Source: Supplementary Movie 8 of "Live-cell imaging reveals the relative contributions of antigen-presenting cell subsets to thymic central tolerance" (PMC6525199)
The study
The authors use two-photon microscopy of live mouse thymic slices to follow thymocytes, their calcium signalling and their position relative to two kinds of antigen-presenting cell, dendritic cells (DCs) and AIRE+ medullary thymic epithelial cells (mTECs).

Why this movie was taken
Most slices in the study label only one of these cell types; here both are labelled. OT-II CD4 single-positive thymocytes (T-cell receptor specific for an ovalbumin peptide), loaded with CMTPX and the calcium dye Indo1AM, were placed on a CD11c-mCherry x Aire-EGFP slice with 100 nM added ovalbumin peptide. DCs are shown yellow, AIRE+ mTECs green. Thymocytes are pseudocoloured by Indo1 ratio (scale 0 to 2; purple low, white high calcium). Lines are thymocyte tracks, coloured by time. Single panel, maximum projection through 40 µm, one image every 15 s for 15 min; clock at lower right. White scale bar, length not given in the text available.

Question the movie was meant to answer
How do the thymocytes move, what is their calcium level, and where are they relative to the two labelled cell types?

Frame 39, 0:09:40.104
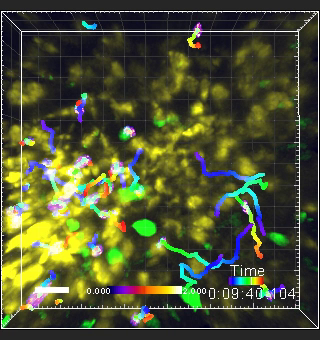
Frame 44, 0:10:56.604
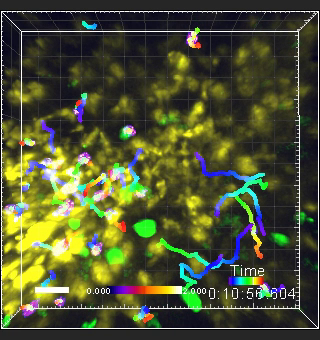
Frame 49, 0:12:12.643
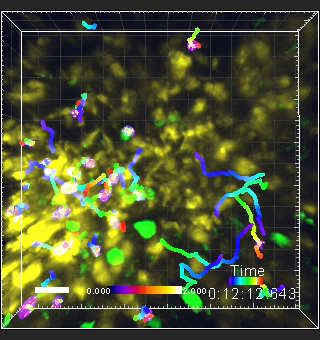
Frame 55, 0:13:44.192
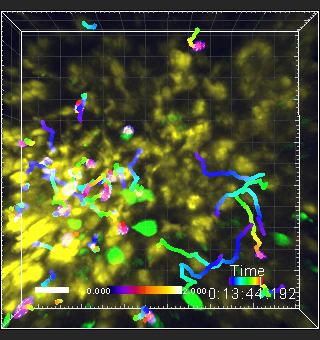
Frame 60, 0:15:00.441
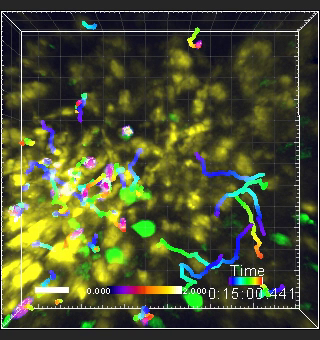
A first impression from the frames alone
Late in the movie several thymocytes gather around the rim of a small gap dim in both APC labels. Seen: tracks from more than one thymocyte outline a nearly closed loop about the size of one cell. From about 10 min, thymocytes appear on both arms of the loop, and by frames 56-60 three profiles sit around it, creeping along the rim. The middle has little DC or AIRE signal. Guess: an unlabelled object occupies the gap, such as an AIRE-negative mTEC, a B cell, a macrophage, a vessel or a corpuscle, and thymocytes crawl on its surface or share a peptide-presenting site. Projection could equally make a ring from paths at different depths. The notes describe local creeping among DCs but not this shared circular geometry.

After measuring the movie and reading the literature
Thymocyte ring: mostly overlapping paths, gap not empty
Three young T cells do end the movie beside a cell-sized loop, but the loop is outlined by paths laid down at different times in a flattened 40 µm volume, and its middle holds about as much dendritic-cell-coloured signal as the tissue around it.

During negative selection, thymocytes that recognise antigen slow down, raise calcium and often clump near the cell presenting it. The first reader saw several OT-II thymocytes lining a loop about the size of one cell and asked whether they were crawling over something unlabelled.

Two limits come first. The depth test that would settle this cannot be run, because only a flattened 40 µm projection exists. And the chance test came out partly against my reading: randomly rotated and jittered tracks enclose a loop in only 3-4% of trials, although the pattern was picked before it was tested.

The cells are there. Three profiles sit at the left, right and upper-right corner by frame 56, and two of them join by frame 58. Cover of the rim rises from 0.19 in frames 21-30 to 0.42 in frames 51-60, while thymocyte signal in the whole patch stays flat. The convergence is real in this one place; its cause is untested.

The ring is weaker. At most 5 of 8 rim octants are occupied at any moment, and all eight only when frames are pooled. The outline combines an out-and-back walk on the top-left arm, a cell moving along the bottom and up the right arm, and an earlier cell coming down the right arm. Directions reverse, so nothing keeps circling. In the sharper published still the loop is open. Enclosed track areas occur in 2 of 5 other movies, including one without antigen.

The gap lacks AIRE-green but is not empty of yellow. With tracks and thymocytes removed, its late value is 71 grey levels against 74 in the surrounding band, which puts it at the 63rd percentile of the cluster and the 87th of the field. It is slightly below the band in 15 of 20 late frames, so a small local dimness remains. CMTPX and CD11c-mCherry shared a detector, so yellow is not a clean DC signal. The movie therefore cannot establish an object negative for both labels, nor exclude one.

The paper already shows the stronger pattern. Fig. 1j and Movie 7 have OT-II cells ringing a dark region with no visible APC, on a slice where only DCs were labelled. The dual-reporter slices were made to test such cases, and 0 of 37 OT-II cells are plotted without APC contact. Aggregates of OT-II cells are quantified in Supplementary Fig. 6. The Movie 8 loop is not mentioned.

I infer slow cells meeting in a crowded DC patch, with overlapping paths drawing the loop (about 70%). Contact with a labelled DC is the main rival (about 20%); a shared unlabelled presenting cell is about 6%.

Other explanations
1. The cells touch a labelled DC or fine DC processes in or around the gap (about 0.2). For: yellow is present inside (71 against 74 outside, late); in Supplementary Fig. 2c no OT-II cell (0 of 37) is plotted without APC contact. Against: no compact bright DC body inside; out-of-plane haze could give the same value.
2. They share an object negative for both labels, such as an AIRE-negative mTEC, B cell, macrophage, vessel or corpuscle (about 0.06). For: no green; slightly less yellow than the surround in 15 of 20 late frames; the loop is uncommon in the randomisation. Supplementary Fig. 6d also shows OT-II aggregates in RIP-mOVA contacting AIRE+ mTECs or DCs at frequencies that, read off the bars, sum to less than 1, and 6a shows Ova mRNA highest in mTEClo, but this movie used added peptide, not RIP-mOVA. Against: yellow is not absent; no marker; 0 of 37. A projection can hide a dark object, so it is not excluded.
3. An ordinary OT-II aggregate: two late profiles join at frame 58. Compatible with the best explanation and with rival 1.
Caveat for all: CMTPX and CD11c-mCherry shared one 605/70 detector here, so yellow may include dye-loaded thymocytes.

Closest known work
PMC6525199 (source; passages, figures and Movie 7 opened) is nearest. Same: OT-II cells with high calcium clump and ring a region without a visible APC. Differs: a DC-only slice, so the dark area could be an AIRE+ mTEC. What would be left as new is a ring with both APC types labelled, and that is not established here.
PMC3660248 (opened, passages). Same: thymic-slice imaging of arrest on antigen; cites confined migration with serial DC contacts in the medulla. Differs: no ring in the passages read.
PMC6957271 (opened, passages). Same: thymocytes in close contact with phagocytes during negative selection. Differs: no ring in the passages read.

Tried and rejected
Depth from track occlusion: red track pixels keep low green (59-66) beside neighbours at 109-134; this may mean both red arms lie in front of much of the haze, which would count against different depths, but the renderer's blending is unknown, so it is not used. Sustained one-way circling: rejected, directions reverse. A global rise in thymocyte signal: rejected. First interior measures included track-edge or thymocyte pixels; a check replaces them. Rim-shift test: circular, little weight. Hole counter: not specific.

